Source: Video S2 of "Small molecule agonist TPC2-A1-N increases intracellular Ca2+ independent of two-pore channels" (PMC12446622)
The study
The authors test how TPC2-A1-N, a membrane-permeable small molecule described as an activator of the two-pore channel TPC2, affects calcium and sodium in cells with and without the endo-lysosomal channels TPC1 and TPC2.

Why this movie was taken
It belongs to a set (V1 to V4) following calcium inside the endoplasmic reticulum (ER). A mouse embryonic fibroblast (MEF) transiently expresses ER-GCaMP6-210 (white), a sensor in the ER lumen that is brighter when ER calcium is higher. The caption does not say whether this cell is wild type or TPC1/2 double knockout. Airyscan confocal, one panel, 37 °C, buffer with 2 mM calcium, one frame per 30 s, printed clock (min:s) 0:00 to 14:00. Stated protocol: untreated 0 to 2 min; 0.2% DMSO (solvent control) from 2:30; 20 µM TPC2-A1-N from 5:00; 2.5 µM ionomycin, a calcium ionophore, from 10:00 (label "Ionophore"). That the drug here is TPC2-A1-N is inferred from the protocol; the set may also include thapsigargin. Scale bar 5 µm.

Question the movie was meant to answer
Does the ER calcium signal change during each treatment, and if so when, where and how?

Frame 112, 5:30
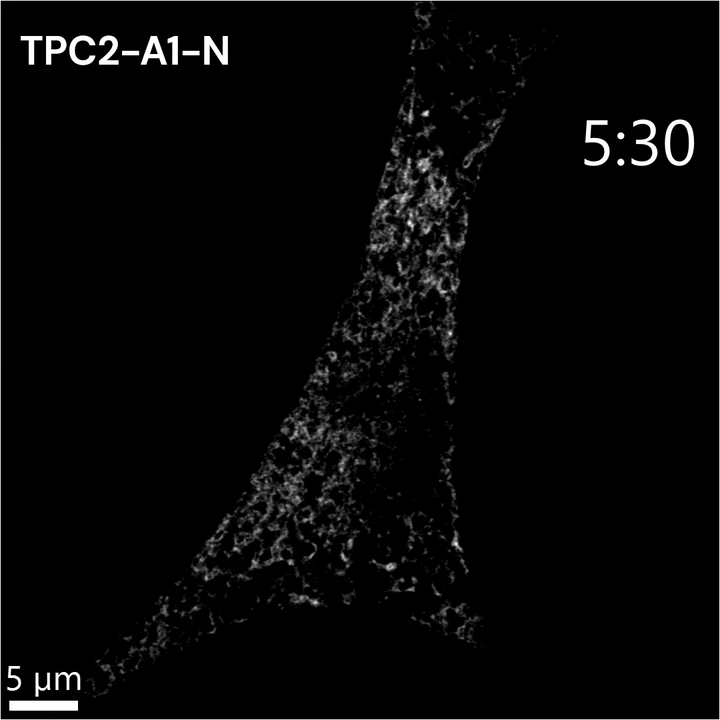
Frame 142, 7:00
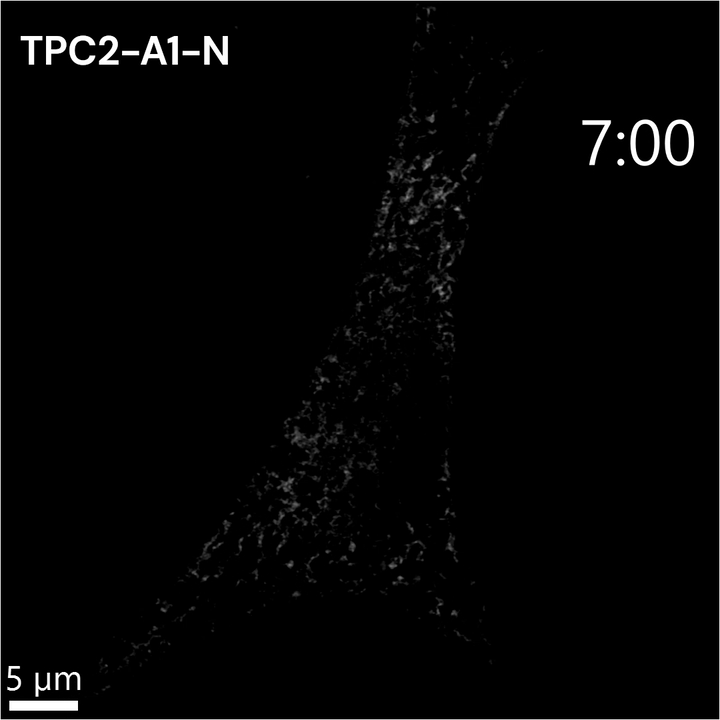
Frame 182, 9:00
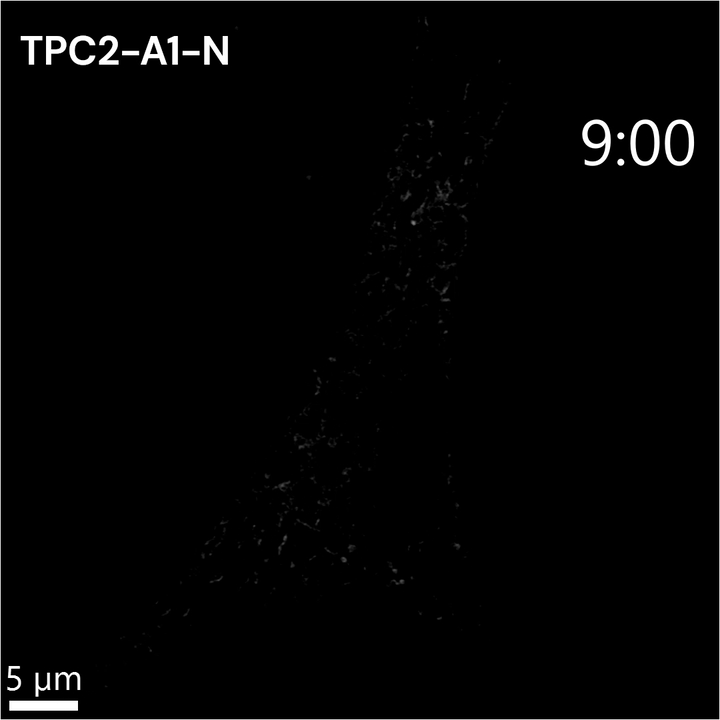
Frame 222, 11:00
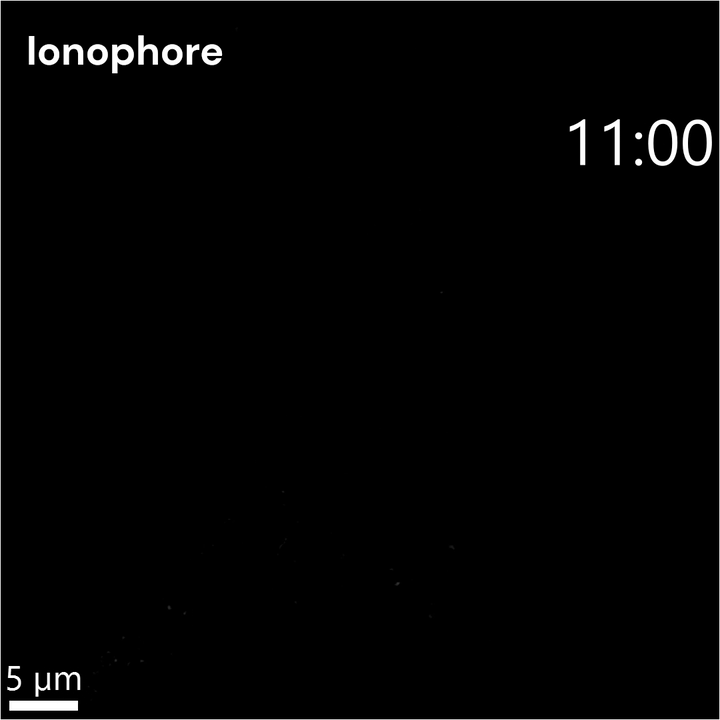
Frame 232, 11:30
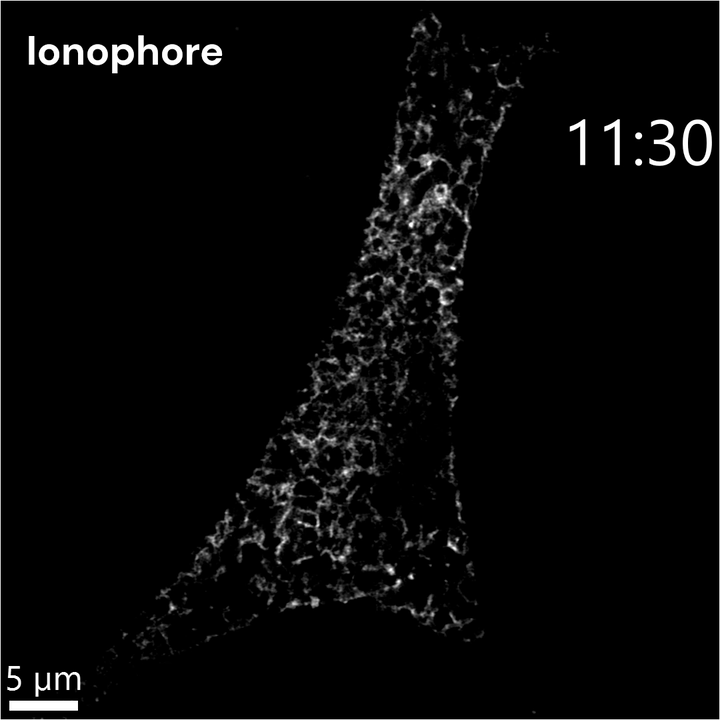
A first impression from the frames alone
ER landmarks seem to stay in place from the TPC2-A1-N period through the blackout and rebound, so remodelling may have slowed before the ionophore. Frames: a punctum, a cluster and an edge segment recognisable at 5:30 to 7:00 appear at nearly the same places at 9:00 to 10:00 and again in the relit mesh at 11:30 to 12:30. Between 0:00 and 4:30 the mesh around comparable features rearranged from one time point to the next. This revises the note that movement stalled only after ionomycin. Established knowledge: ER tubule movement uses ATP-driven motors and GTP-driven fusion, and SERCA also needs ATP. Inference: an energy shortfall under the compound could both stall the ER and stop calcium reuptake, without any TPC. Stalling could instead follow store loss or a cytosolic calcium rise. Selecting the brightest, least mobile structures in a dim image may exaggerate the stability.

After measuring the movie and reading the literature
Drug slows the ER before the ionophore arrives
After the drug TPC2-A1-N, the endoplasmic reticulum of a fibroblast lacking the drug's supposed target channels shifts shape more slowly before any ionophore is added, and in two other cells of the same study organelles marked on endo-lysosomes stop moving within a minute.

First, what is missing: no movie follows cells in DMSO alone for the same time, none uses a calcium-insensitive ER marker, and none measures ATP, mitochondria or actin. The cause therefore cannot be settled here.

The ER of a fibroblast normally redraws itself continually. In this TPC1/2-knockout cell (genotype) the 30 s correlation of the mesh stayed at 0.53-0.61 untreated and in DMSO, then rose to 0.67-0.74 from 7:00. Dimming alone acts the other way: untreated frames degraded to the same brightness gave about 0.50. At 7:30-9:00 all 10-11 non-overlapping tiles exceeded that control. Ionophore-stalled frames degraded alike gave 0.75-0.82, so the slowing is partial. Blob size, shuffled tiles, codec and selection of static sites do not explain it.

The named landmarks are weaker evidence. Patches taken at 6:00 are lost by 9:00-10:00; those taken at 8:00 persist to 10:00 and partly into the relit mesh. Slowing develops at about 6:30-7:30, not 5:30.

Among the four ER cells the effect is clear in two, both knockouts. One wild-type cell shows no native rise, only an excess over the degraded control; the other darkens too fast. These do not make a genotype comparison.

The two remaining movies give an independent test with a different sensor, on endo-lysosomes in calcium-free buffer. Movement nearly stops within 30-60 s of TPC2-A1-N in both cells, one wild type and one knockout: correlation 0.38-0.48 before, 0.82-0.93 after, shuffled null unchanged at 0.16-0.19. It stays arrested to ionophore although the calcium signal has already fallen below its starting level. There is no vehicle step in these two movies, so an effect of adding solution is not excluded.

What this means is open. Calcium is known to freeze ER and lysosomes through INF2 actin, but transiently and, in the cells tested, not in calcium-free medium. The lasting arrest seen here fits that poorly. It is compatible with the reader's energy-shortfall idea, which remains an untested inference, and with other direct effects. The different tempo, fast for endo-lysosomes and slow for ER, also needs explaining; buffer, label and cells differ.

In the passages and figures examined, the paper reports only fluorescence levels. What remains new is reduced organelle movement under a supposed TPC2 agonist, in 2 of 4 ER cells and 2 of 2 endo-lysosome cells, three of those four being knockouts. This is a lead about an off-target action worth a cheap control experiment, not a demonstrated mechanism.

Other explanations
1. Energy shortfall from the compound (about 20%): fits a lasting arrest of two organelle systems and weak refilling; no ATP or mitochondrial measurement exists, and the sensors still respond to later ionophore and calcium. Untested.
2. Store loss or another direct effect on cytoskeleton or cytoplasm (about 20%): untested. In the ER movies slowing builds as the store empties, but V5/V6 freeze within 30-60 s.
3. Display/selection bias in the ER movies (about 10%): the only ER label is calcium-sensitive. Against: two kinds of brightness matching, equal null, late-lit sites not static at baseline. For: V3 native r stays at 0.55-0.56.
4. Solution addition, light, focus or time (about 15%): V5/V6 have no DMSO step and V2 drift ends near addition. Against: DMSO addition gave no slowing in V2.
5. Codec, noise or fixed pattern: about 2%; unchanged lit pixels in V5/V6 only 1-14%.

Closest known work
PMC5140269 (opened): nearest. Same: calcium rise (ionomycin, ATP, thapsigargin with external calcium) freezes ER, mitochondria and lysosomes through INF2 actin. Differs: within seconds, reversed in minutes, prevented in calcium-free medium; no TPC2-A1-N. Left as new: reduced motion under TPC2-A1-N, in TPC1/2-KO cells, lasting to ionophore and, for endo-lysosomes, in calcium-free buffer.
PMC2668765 (opened): ionomycin, not thapsigargin, fragments neuronal ER; not slowed remodelling.
PMC13462750 (opened by keyword): TPC2-A1-N empties the ER, blocked by BAPTA, bafilomycin and dominant-negative TPC2, so it disputes TPC independence; organelle motion not found in passages read.
PMC8355327, PMC6314542 (opened by keyword): ER dynamics, no calcium or energy test returned.
PMC11245118, PMC13001433 (abstracts only).
A last search on ATP depletion and lysosome motility could not be run.

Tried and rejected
Unregistered overlap was drift-confounded, redone in a check. Landmark persistence from 5:30: rejected. Full ER stall before ionophore: rejected (0.71 against 0.75-0.82; overlap keeps decaying with lag). Cross-blackout overlap (10:00 to 11:30, 0.26 against 0.15-0.21) is weak because ionomycin is present. V3 12/18 to 25/46 tiles above native baseline: no clear native rise. V4 10:30-11:00: native r falls back to 0.39 (ionophore already labelled). My first draft favoured calcium-actin arrest more strongly; V5/V6 weakened it.

